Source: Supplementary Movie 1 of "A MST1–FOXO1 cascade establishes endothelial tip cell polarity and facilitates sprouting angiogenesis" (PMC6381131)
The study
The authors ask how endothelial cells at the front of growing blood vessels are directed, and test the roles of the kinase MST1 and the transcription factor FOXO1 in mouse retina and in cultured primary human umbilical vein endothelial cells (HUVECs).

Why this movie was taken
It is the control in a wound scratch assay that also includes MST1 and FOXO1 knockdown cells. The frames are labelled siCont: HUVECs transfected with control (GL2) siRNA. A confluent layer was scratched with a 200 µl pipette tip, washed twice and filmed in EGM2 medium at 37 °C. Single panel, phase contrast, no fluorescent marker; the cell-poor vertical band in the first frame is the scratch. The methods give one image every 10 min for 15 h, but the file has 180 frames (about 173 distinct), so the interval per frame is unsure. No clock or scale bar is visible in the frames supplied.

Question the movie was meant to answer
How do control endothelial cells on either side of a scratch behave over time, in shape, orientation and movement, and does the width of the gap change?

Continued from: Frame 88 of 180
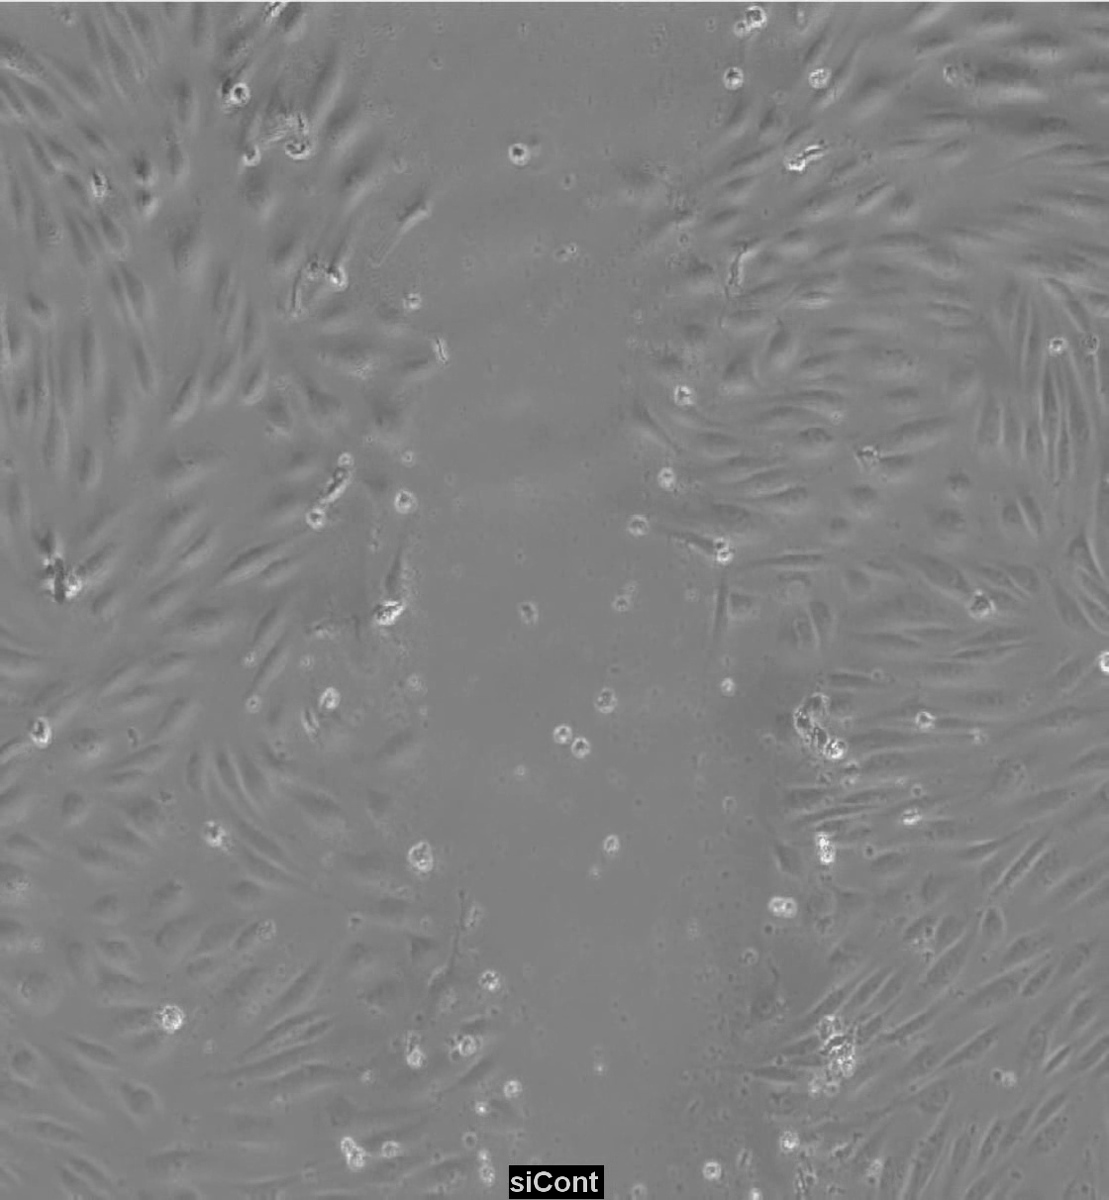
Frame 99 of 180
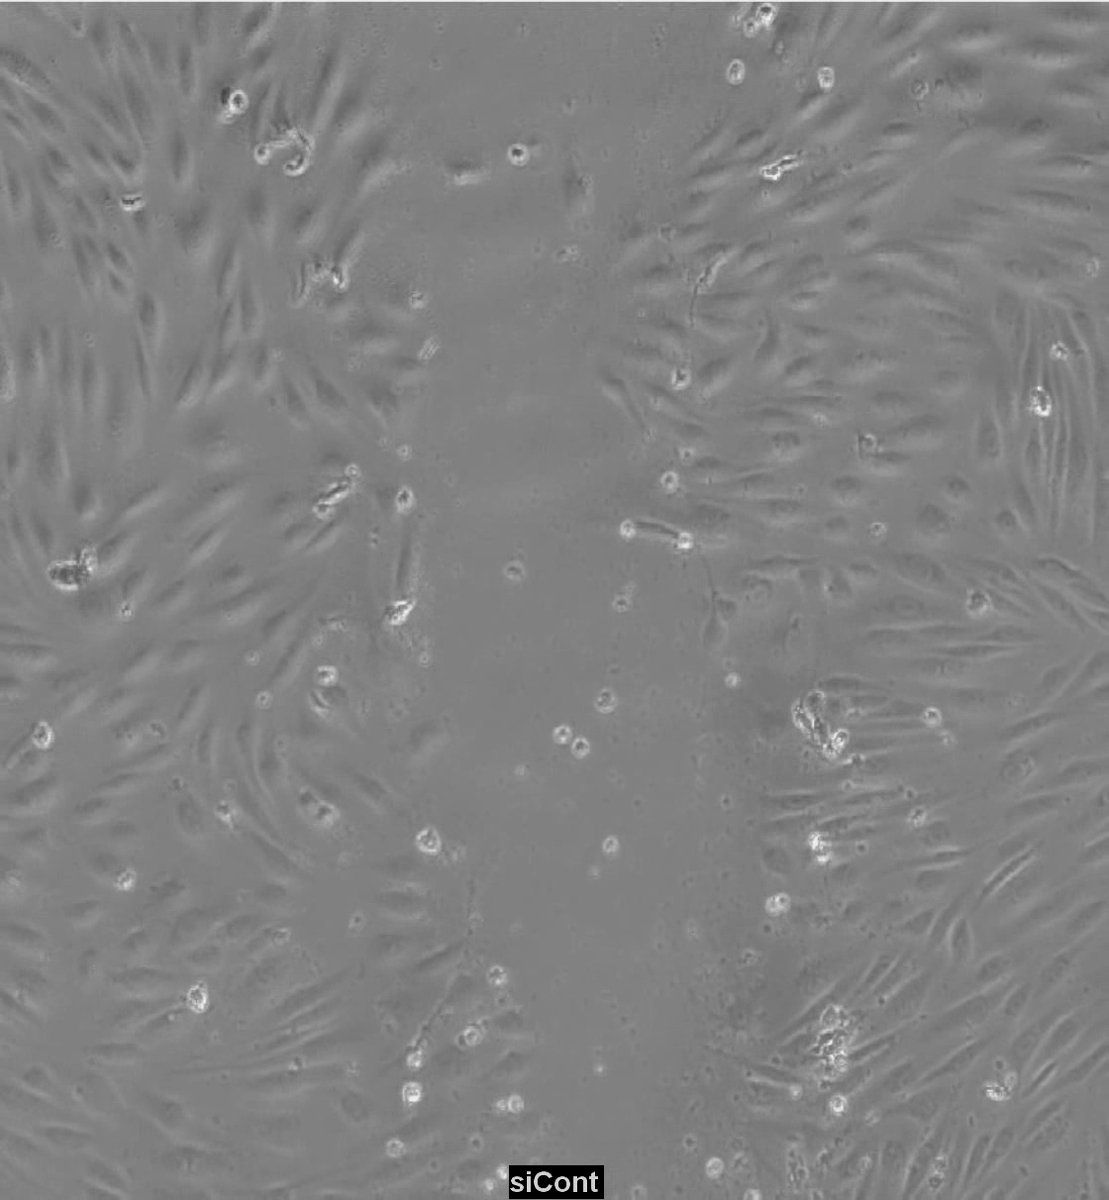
Some cells now leave the front and migrate on their own ahead of the sheet. The dark cell that stepped out of the upper left margin has crossed more bare substrate and shows no clear contact with its neighbours, while a second cell comes from the upper right, so the distance between the two roughly halves. Their opposing paths across the scratch suggest that a cell can keep its front-rear polarity without pull from junctions, although thin attachments could escape phase contrast.

The connected right front advances too, narrowing the upper-middle gap by very roughly a sixth; the lower right edge still creeps. The deep left clump shifts toward the gap again, which supports advance in bouts.

A few rows behind the lower left margin, a cell rounds up, stays round for about 20 minutes, then becomes a two-lobed pair. This is a second clear division. Another cell, higher in the left sheet, turns narrow and phase-bright, then abruptly gives way to two dim cells, probably dividing without rounding fully. Both lie in the sheet, not at its edge. The fast round body sliding along the deep right bundle is probably loosely attached, since the bundle itself barely moves.

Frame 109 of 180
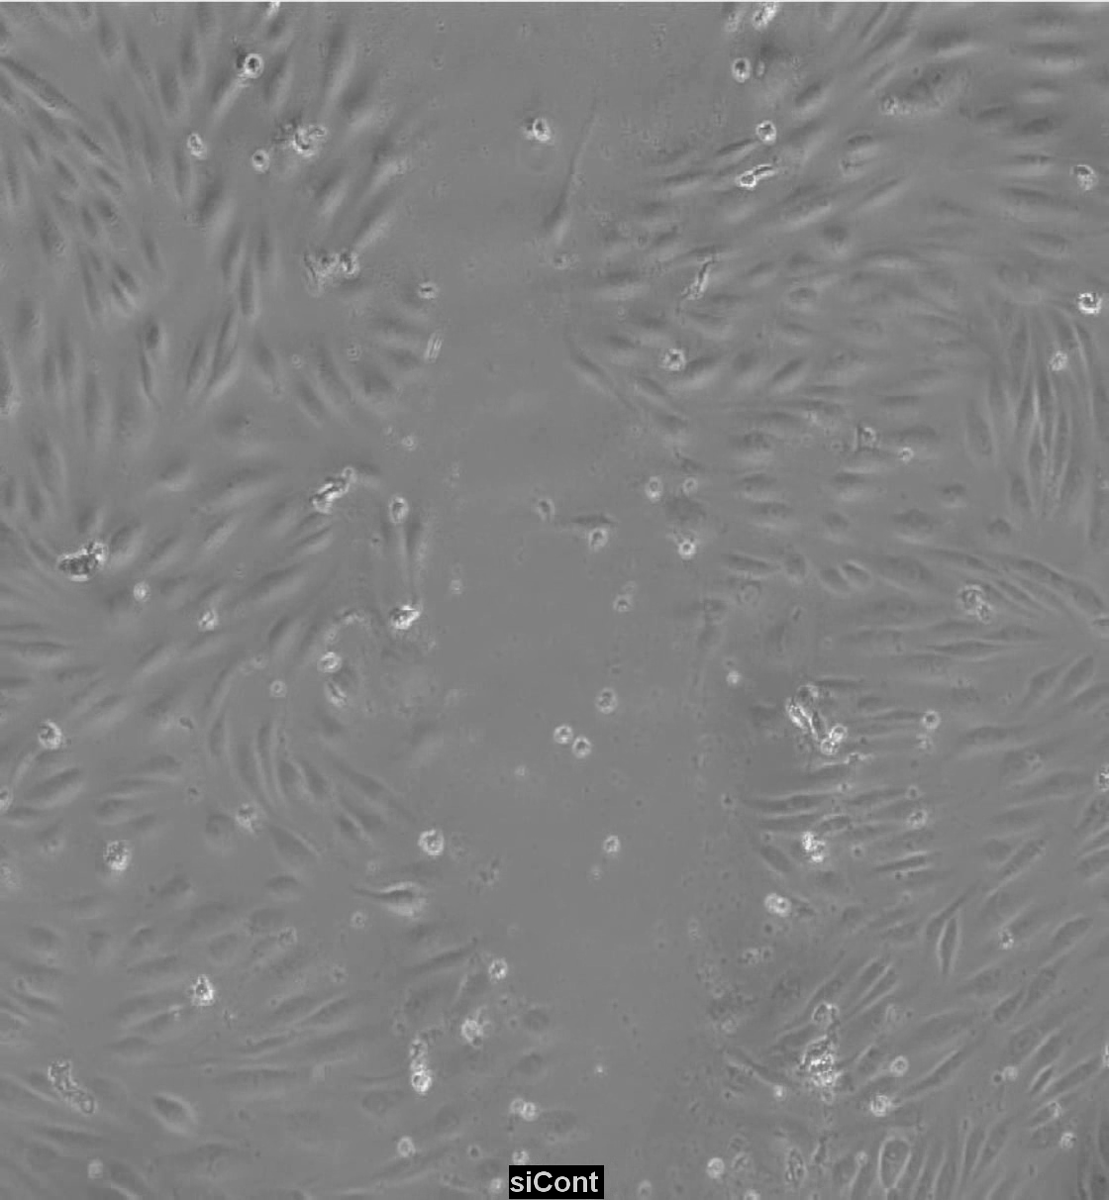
Single cells keep scouting ahead while the sheets close behind them, but the scouts do not hold a straight course. The dark cell from the upper left reaches a round body in mid-gap, becomes compact beside it, and the two then shift together. The cell opposite lies lengthwise in the scratch, its long, thin process probably a trailing tail that has not yet released. So my idea that lone cells keep steady polarity across the gap needs weakening: away from neighbours, they readily turn or pause.

A third cell pulls away from the middle right front, and a nearby mid-gap body drifts toward it, perhaps tugged by an unseen protrusion. Bodies farther down, with no cells close by, stay put.

The connected right front again advances most, narrowing the upper-middle gap by roughly a sixth; the lower right still creeps. The round body leaves the deep bundle and passes another that was already separate, so the pair at the field's edge is loose debris and not two daughters.

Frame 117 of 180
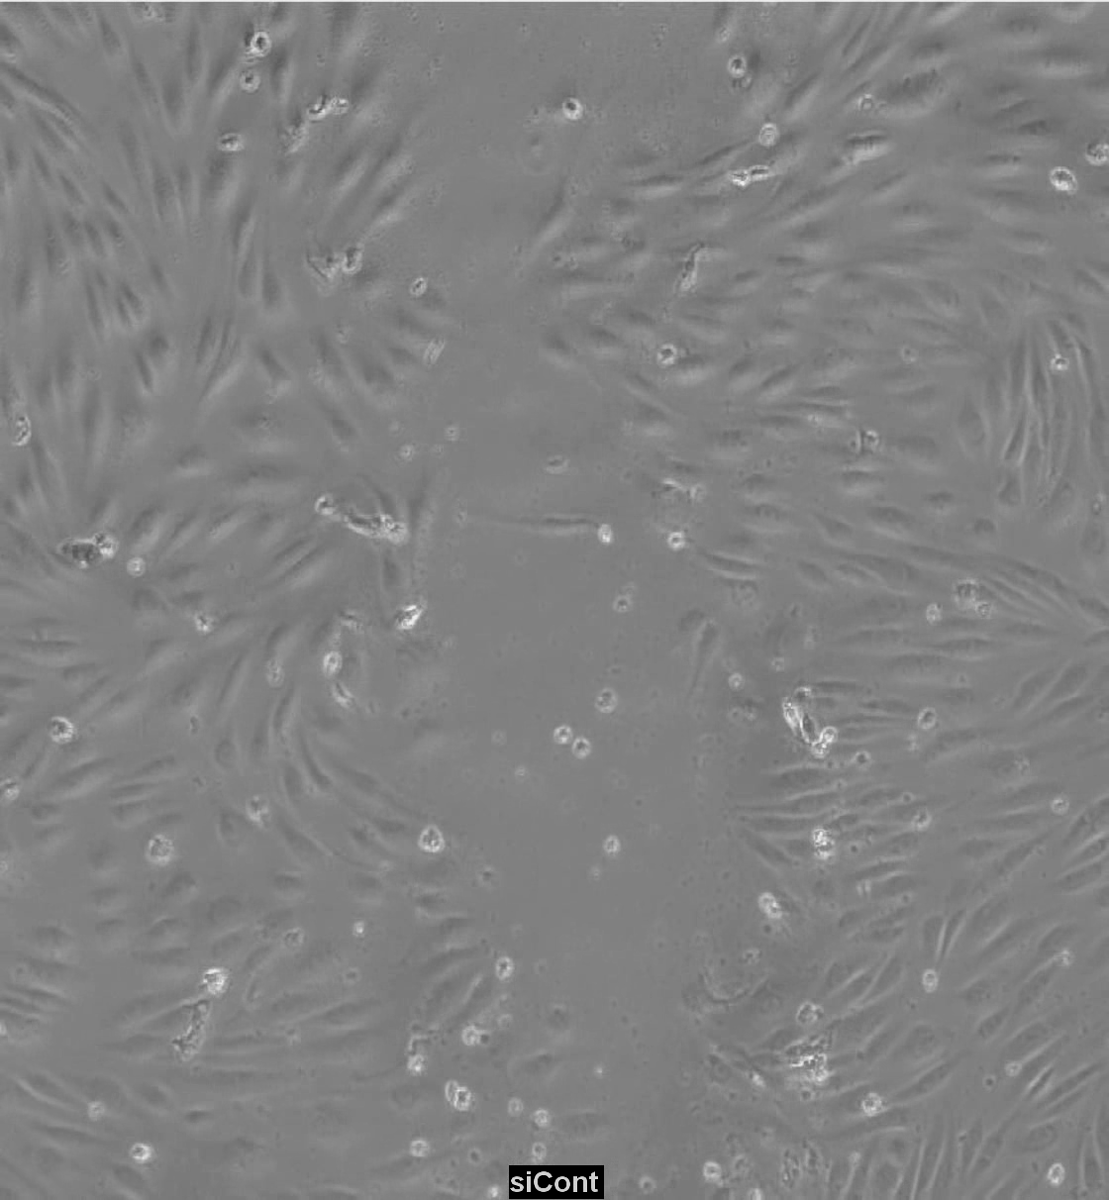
The sheet front is catching up with its scouts while another lone cell reaches out ahead. The cell lying lengthwise in the upper scratch barely travels, but its long process shortens greatly, which supports a trailing tail that has released and retracted, probably through actomyosin contraction. The connected right front moves up beside this cell, so separation from the sheet may be temporary, though phase contrast cannot show whether junctions re-form. Here the gap narrows by very roughly a fifth.

The cell that left the middle right front extends a long, thin process most of the way to the opposite margin while a round body stays at its rear. The cell thus lengthens more than its rear moves, probably because protrusion outpaces rear detachment.

At the middle left margin, the crumpled strand swings round and joins a round body, so neither reports sheet advance reliably. The deep left clump stalls again, fitting movement in bouts, and the deep right bundle still lies along the cut.

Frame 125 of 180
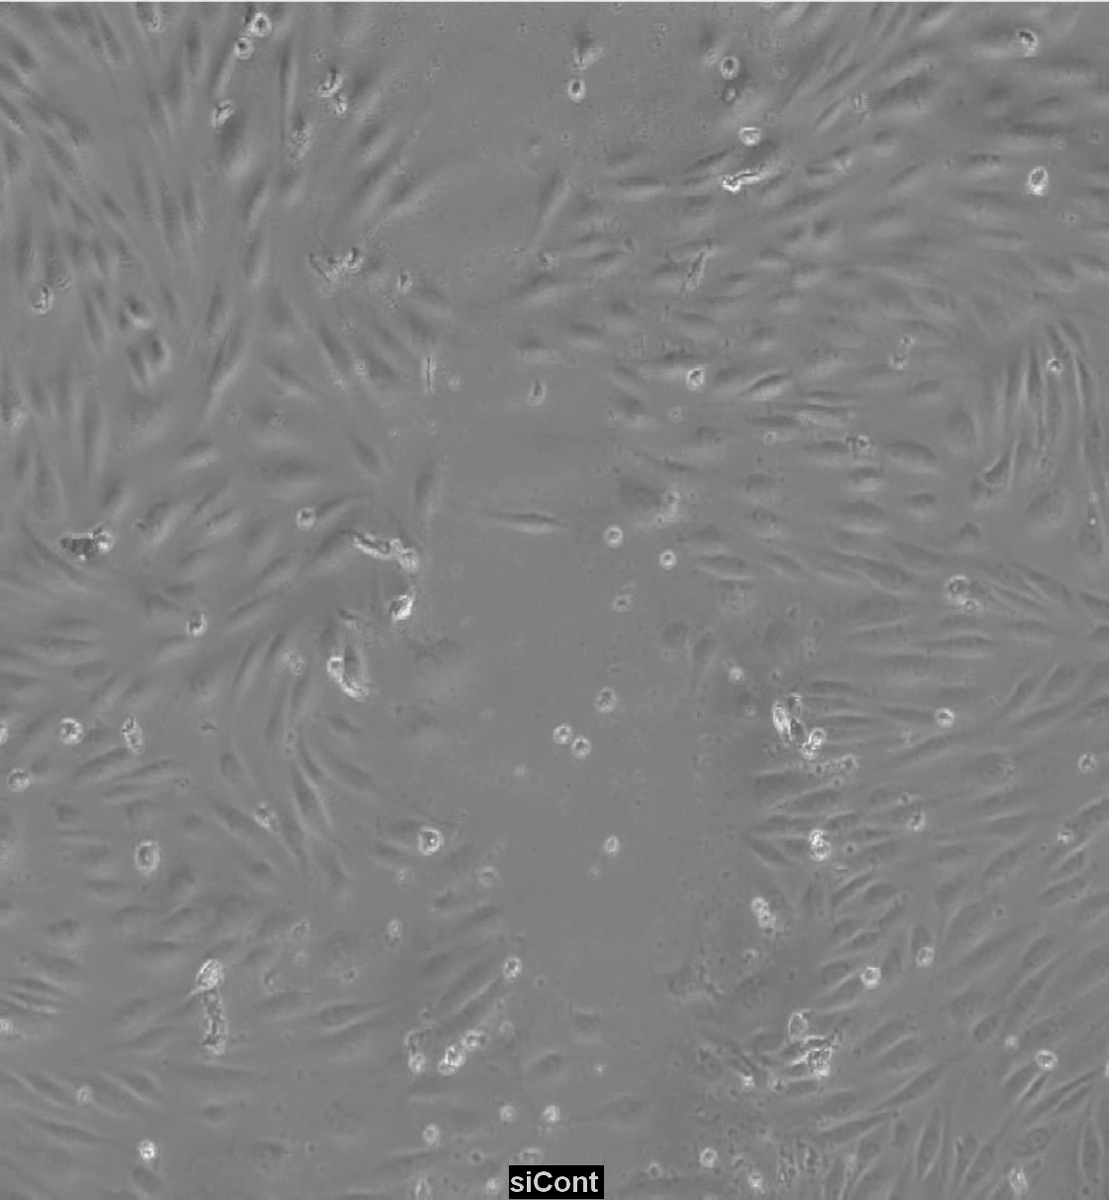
The lone cell crossing mid-gap now frees its rear and moves forward as a whole. Its body advances toward the left margin while the round body that had sat at its rear stays behind, ending clearly separate. Last time the cell mostly lengthened; releasing the rear turns that stretch into travel, probably through adhesion turnover and actomyosin contraction. Its thin front now reaches close to a left margin cell, but phase contrast cannot show whether they touch or form a junction.

Above, the connected right front advances alongside and below the cell lying lengthwise, which hardly travels, so sheet cells now do more to close this stretch. The gap there narrows by at least a quarter; the debris-laden lower right still only creeps.

Many rows behind the upper right front, a cell condenses into a dark body with a bright rim, then becomes two dark cells side by side, probably a division well inside the moving sheet.

The crumpled strand on the left margin separates from its round body, so their joining was temporary. Deep on the left, four neighbouring spindle cells shorten and become more compact together; each was already separate before, so this looks like local crowding and not mitosis. The deep left clump and right bundle barely change.

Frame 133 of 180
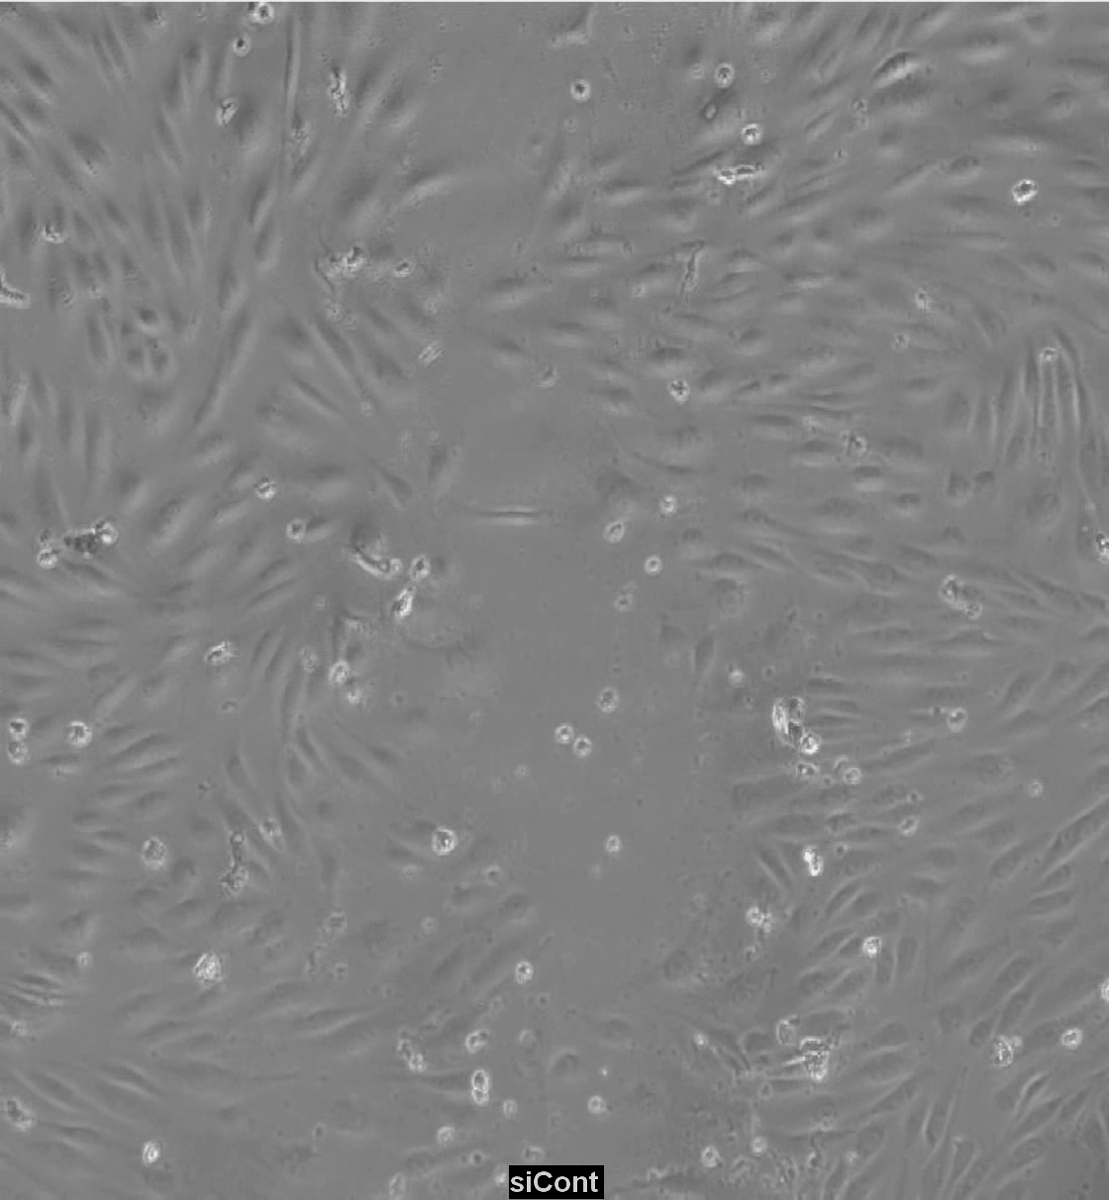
Both margins are now supplying the advance, while the lone cell crossing mid-gap slows as it nears the far side. Its body shifts only slightly toward the left margin, and it stays long and narrow with its thin front beside a margin cell. Contact there may be suppressing protrusion, as in contact inhibition of locomotion, or its rear may still be anchored; phase contrast cannot distinguish these.

The connected right front moves past a mid-gap body, narrowing the upper-middle gap again by at least a sixth. At the upper left, a margin cell now lengthens across toward the cell lying lengthwise. Lower left cells also move inward, whereas the lower right remains slow, so which side leads depends on the stretch of wound.

Several rows behind the middle right front, a spindle cell darkens with a bright rim and becomes two cells in line, probably another division inside the sheet.

A bright body at the middle left margin rounds, becomes lobed and breaks into smaller bodies, probably fragmentation of a dead cell or debris. The deep left group of four stays crowded and compact without any cell dividing. The deep clump and right bundle hold position.

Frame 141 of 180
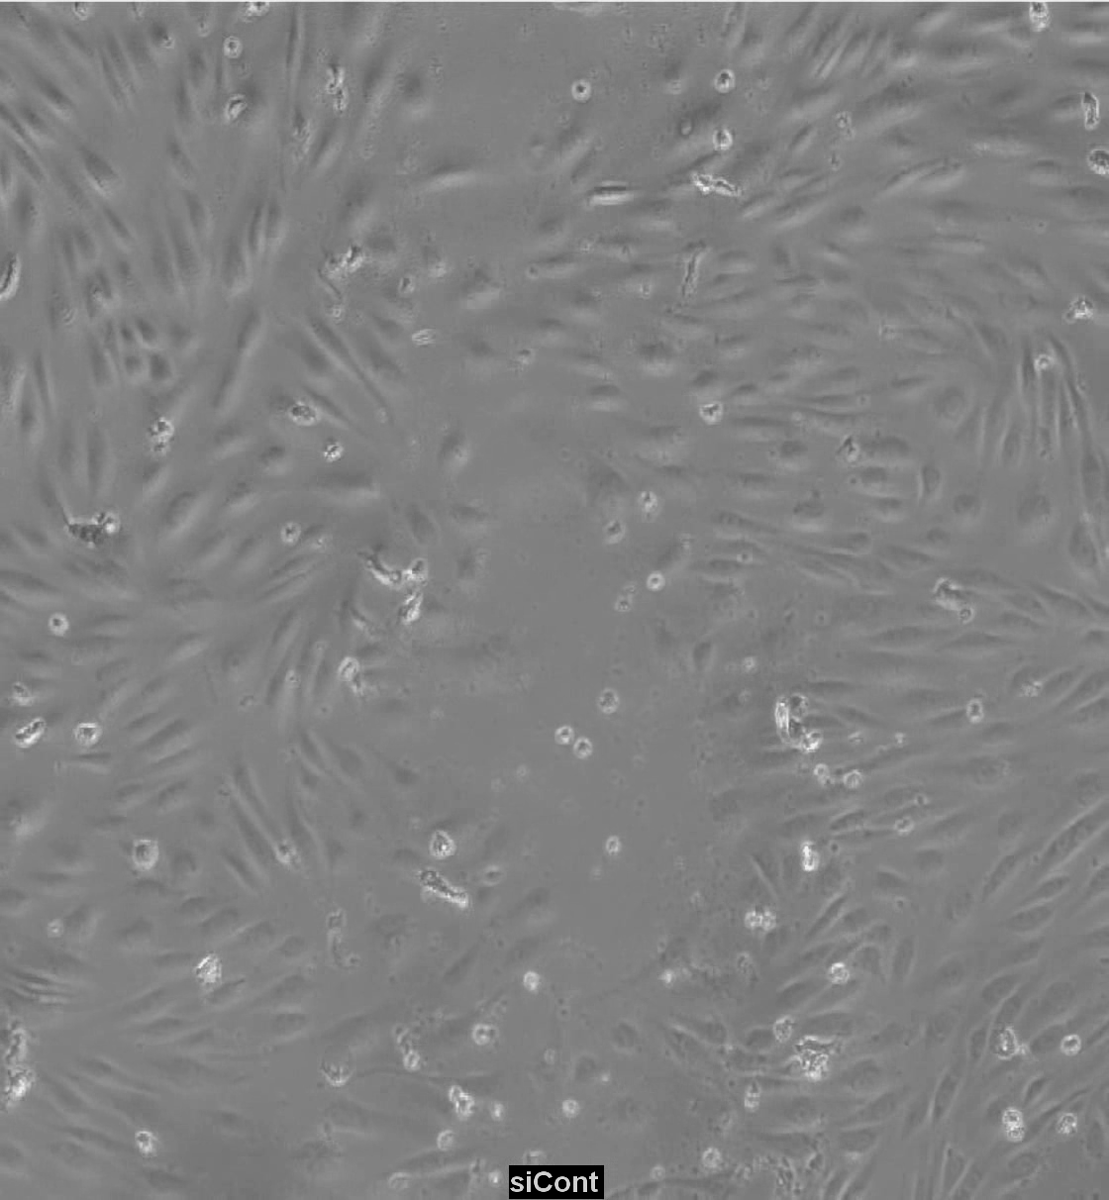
The upper-middle wound is nearly closed: the right front has reached within about a cell length of the left margin, while the stretch below stays clearly open. The lone cell crossing mid-gap loses its long, phase-bright shape, and a shorter, flatter cell, probably the same one, now lies beside the left margin. This fits tail retraction and re-spreading on arrival rather than a stalled, anchored rear, but phase contrast cannot show whether a junction forms.

At the upper front, a spread cell abruptly becomes narrow and bright, perhaps by contraction or mitotic entry. Deep on the left, the compact group now lies as four cells in two pairs, but these are the same four neighbours that had been shortening together, so crowding remains the better reading than division.

Several bodies cross the left sheet far faster than its cells, and a strand from well behind the lower left edge reaches the margin, so these are probably loosely attached debris rather than sheet movement. The deep right bundle keeps its alignment along the cut, although it now fans out.

